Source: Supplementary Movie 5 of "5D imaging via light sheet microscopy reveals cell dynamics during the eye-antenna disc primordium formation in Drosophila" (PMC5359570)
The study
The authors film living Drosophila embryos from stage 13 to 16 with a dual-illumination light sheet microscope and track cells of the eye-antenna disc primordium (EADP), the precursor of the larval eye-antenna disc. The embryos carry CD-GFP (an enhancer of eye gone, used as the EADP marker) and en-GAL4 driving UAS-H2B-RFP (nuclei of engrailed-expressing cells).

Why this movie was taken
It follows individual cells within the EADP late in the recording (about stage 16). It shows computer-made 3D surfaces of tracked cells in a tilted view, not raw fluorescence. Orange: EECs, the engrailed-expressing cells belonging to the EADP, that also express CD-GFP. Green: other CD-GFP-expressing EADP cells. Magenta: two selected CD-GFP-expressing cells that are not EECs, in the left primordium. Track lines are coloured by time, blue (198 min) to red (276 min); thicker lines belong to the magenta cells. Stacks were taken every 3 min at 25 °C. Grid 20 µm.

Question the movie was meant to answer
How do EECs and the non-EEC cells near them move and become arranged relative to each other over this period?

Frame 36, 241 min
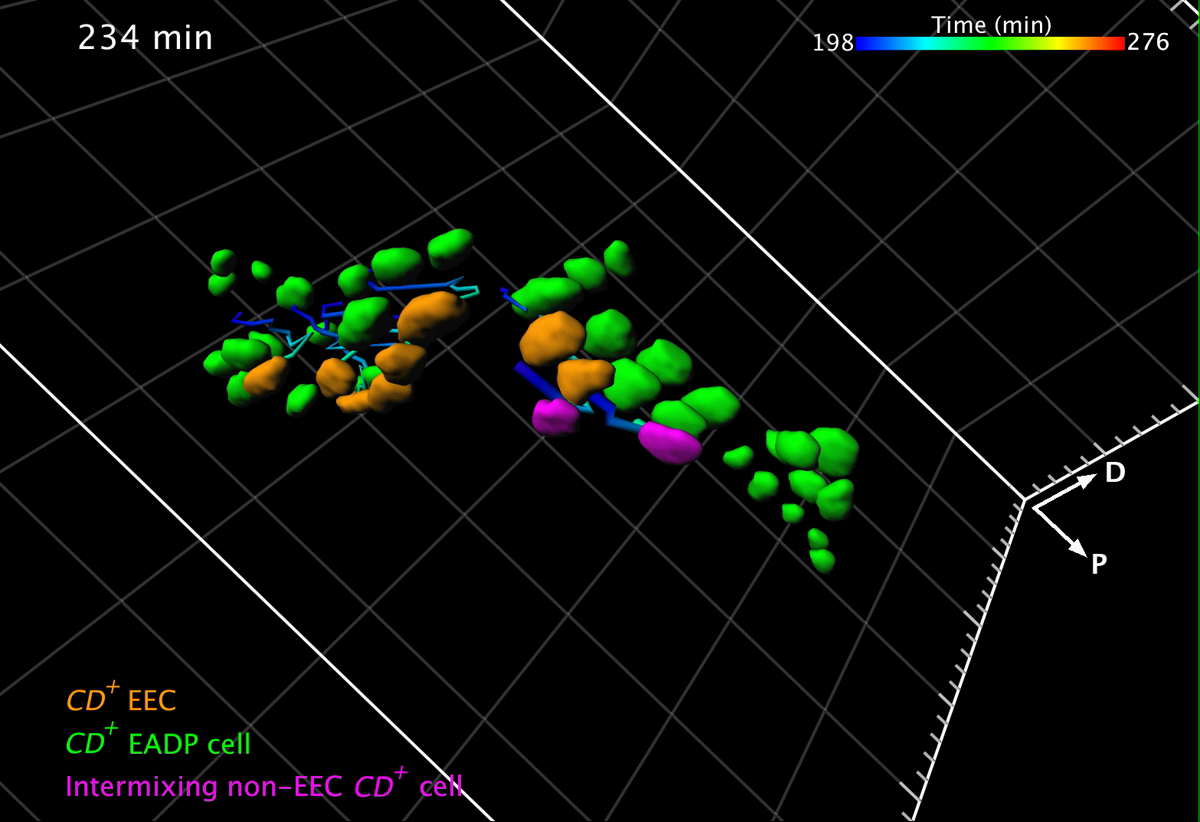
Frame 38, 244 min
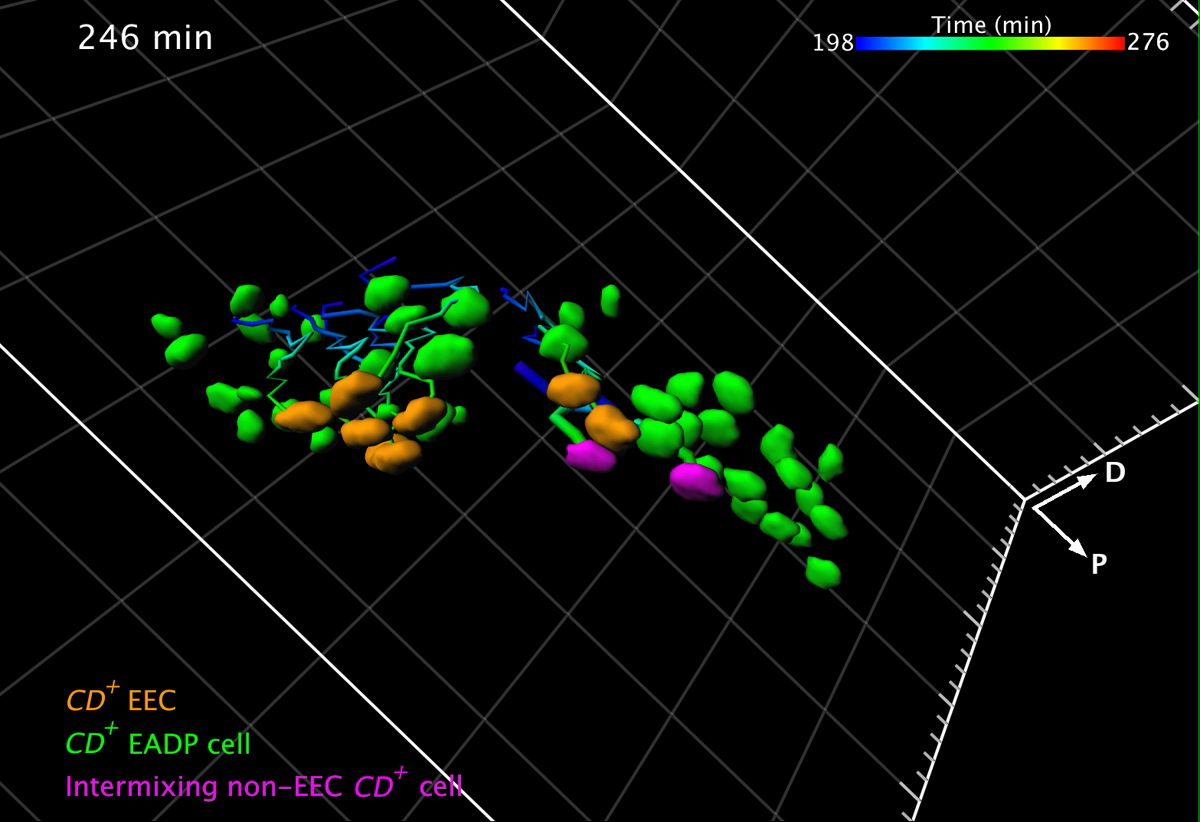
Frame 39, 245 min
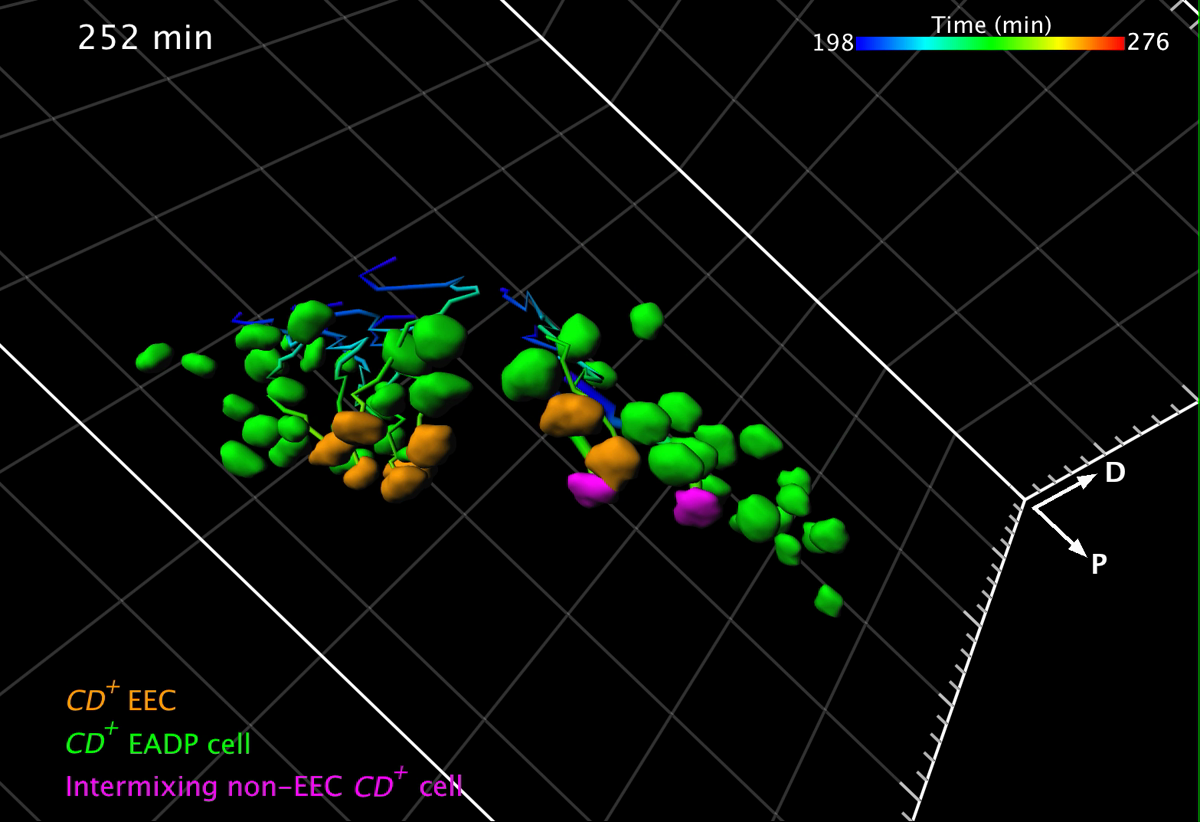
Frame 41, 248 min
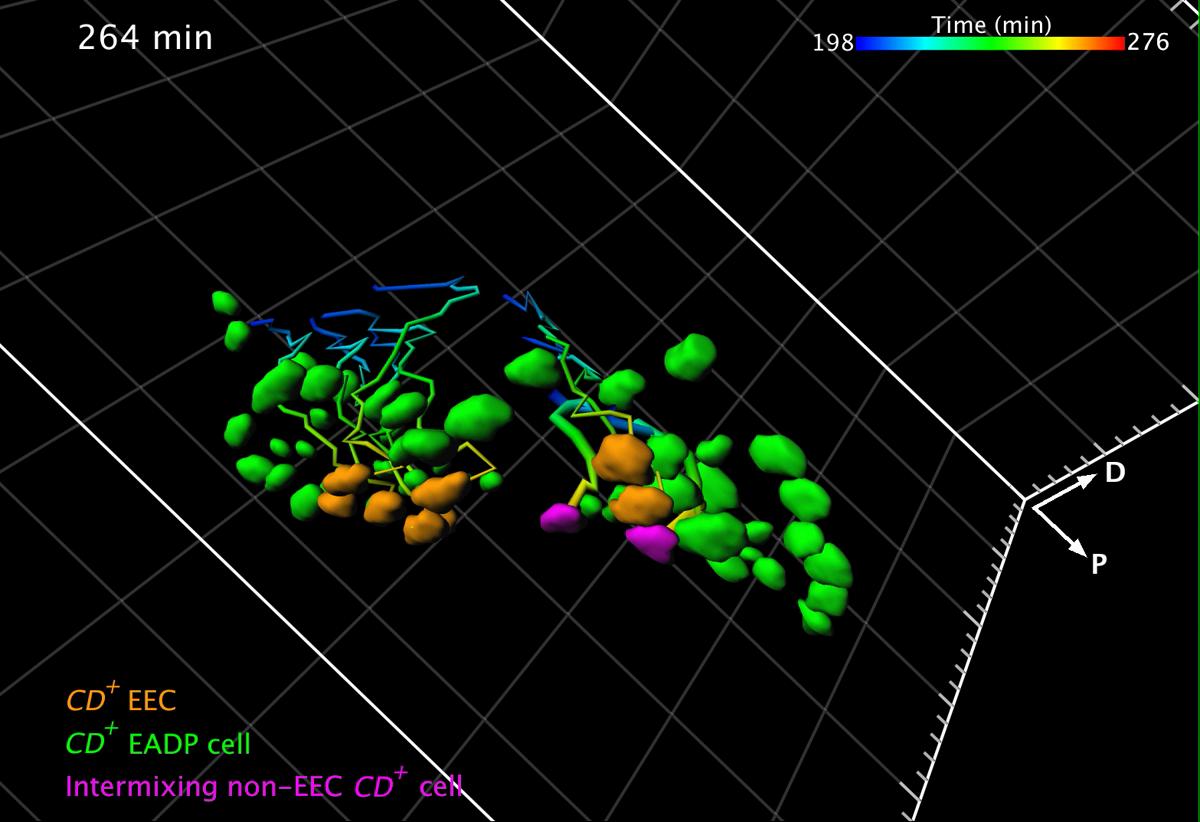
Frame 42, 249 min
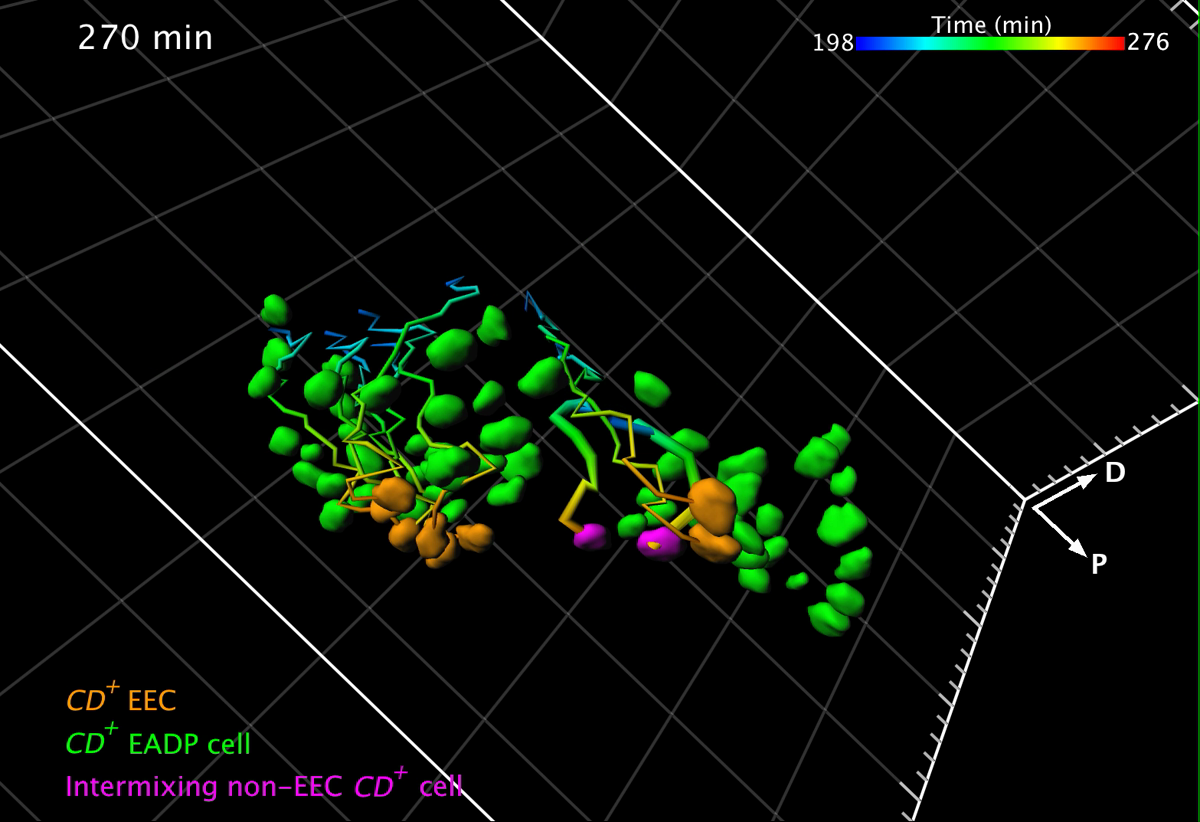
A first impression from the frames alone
Two EECs overtake adjacent non-EECs together in a late burst, reversing the order along the body axis. Seen: the two EECs start anterior-dorsal to the selected non-EECs and end posterior to them. Much of this lead comes after 252 min. By the earlier measurements, both EECs step about 8 to 10 µm in one 6-min interval (264 to 270 min) while the leading selected cell beside them barely moves. Inference: shared head-involution transport cannot reorder neighbours, so local slippage, probably by junction exchange or crawling, must be added. Moving as a pair suggests that the EECs adhere to each other or share a tissue patch. Caution: the step exceeds the spacing to the nearest neighbours, so a tracking identity swap could create exactly this result.

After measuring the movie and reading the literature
Two fly-head cells overtake two tracked neighbours
In one forming eye-antenna disc of one fly embryo, two engrailed-expressing cells that began in front of two tracked neighbours end up behind them along the body axis; raw images suggest the whole rear part of the tissue shifted at about the same time, but the cause is untested and the authors already show these tracks.

What could not be tested comes first: the raw nuclei of the four cells, membranes, and individual non-EECs of the posterior block are not available, so the cause of the movement stays inference.

Seen: the reversal is in the published tracks. Movie 5 is a tilted perspective view, so I calibrated two camera positions from the 20 µm grid (0.13 px) and recovered 3D vertices, which match the authors' A-P curves for these EECs up to a constant offset. In 4 of 4 EEC/non-EEC pairs the order at 276 min is opposite to that at 198 min. At 264 min the EECs lie 8.7 and 4.2 µm anterior to the leading non-EEC; at 276 they lie 2.0 and 4.4 µm posterior to it. Between 264 and 270, 2 of 2 posterior EECs advance 8-10 µm, 6 of 6 other left EECs about 2-4 µm, the leading non-EEC under 1 µm and the trailing one about 4 µm.

Two corrections follow. The pass is staged: only the 2 pairs with the leading non-EEC flip clearly within the burst, and the trailing non-EEC is passed over about 252-270. And the leading non-EEC had first run 15 µm posteriorly by 240 min, then stalled from about 252, so its stall contributes.

A simple swap of the EEC tracks is disfavoured, not excluded: the upper EEC's advance is spread over two 3-min steps, and both are continuous in Fig. 2d. The magenta tracks have no published curve, and sway is visible at 258-273 min.

Raw CD-GFP in Supplementary Movie 1 gives partial support for a block shift. The posterior cluster centroid moves 6.4 µm from 264 to 270 min and the anterior one 1.8 µm. Against this, window correlation in the same call gives only 6 against 3.5 µm, the cluster makes jumps of 5.4 and 4.2 µm at 258-261 and 273-276 that the EECs do not match, and the EECs exceed the cluster by 2-3 µm in the burst. Slippage of the posterior part is thus the leading explanation at about even odds. A tracking error and local active rearrangement remain open. The first reader's claims of junction exchange and EEC adhesion are untested.

The source paper already reports non-EECs 'trespassing' the EEC group, with Fig. 4d showing these tracks and Fig. 2d the EEC acceleration; Fig. S10's caption describes another order change. What remains new is the timing, the stall, and who passes whom, in one primordium of one embryo. The deciding test is the raw stacks at 258-276 min with all posterior-block cells tracked.

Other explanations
1. Tracking identity error (about 25%). For: step comparable to neighbour spacing; manual tracking; apparent lateral whole-field shifts up to about 2.6 µm at 258-273; authors report fluctuations from wriggling. Against: shared by two tracks, spread over two vertices each where visible (Lo at 270 is hidden), continuous in Fig. 2d, and roughly matched by raw GFP. These do not exclude a coordinated error, and the M1/M2 tracks have no published curve at all. Decisive test (raw stacks) cannot be run here.
2. Local junction exchange or crawling by an adherent EEC pair (about 20%), the first reader's idea. For: the two move together and end touching; they exceed the block's GFP shift by 2-3 µm in the burst. Against: a posterior GFP shift of similar sign occurs without invoking the pair. Untested: no membrane signal.
3. Shear or folding between layers without neighbour exchange: part of the best explanation, not separable. U stays dorsal to M2; Lo starts 3.8 µm dorsal to M2 and ends level.
4. Whole-embryo sway alone (under 5%): explains a common lateral jump at 258-264 (U +4.1, M1 +3.7, M2 +5.1 µm) but not a change of A-P order. A pure projection effect is rejected by the 3D fit.

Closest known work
PMC5359570 (opened, nearest): same cells, same tracks, mixing claimed and EEC A-P curves plotted. What is left as new: the staged timing, the stall of the leading non-EEC, and which cells pass which.
PMC9836018 (passages opened): argues that A/P compartments in this disc arise only in mid-larval life, so embryonic mixing would be unsurprising; no cell tracking in the passages seen.
PMC2882433 (abstract opening only, not opened): cells cross an engrailed segment boundary in late embryos with reprogramming; different tissue and identity change.
Three searches gave no other hit on this process by title or opening.

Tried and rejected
Projection artefact: rejected by two-view 3D fit, after a first fit failed from wrong axis handedness (64 px residual). EEC tracks crossing at 270-276: not needed by the vertices, though Lo at 270 is hidden. Spliced or repeated frames: holds are at 28-30 and 44-47; every step in 31-43 changes. Window correlation of GFP: noisy, and it weakens the block contrast. A first segmentation script failed on an import.

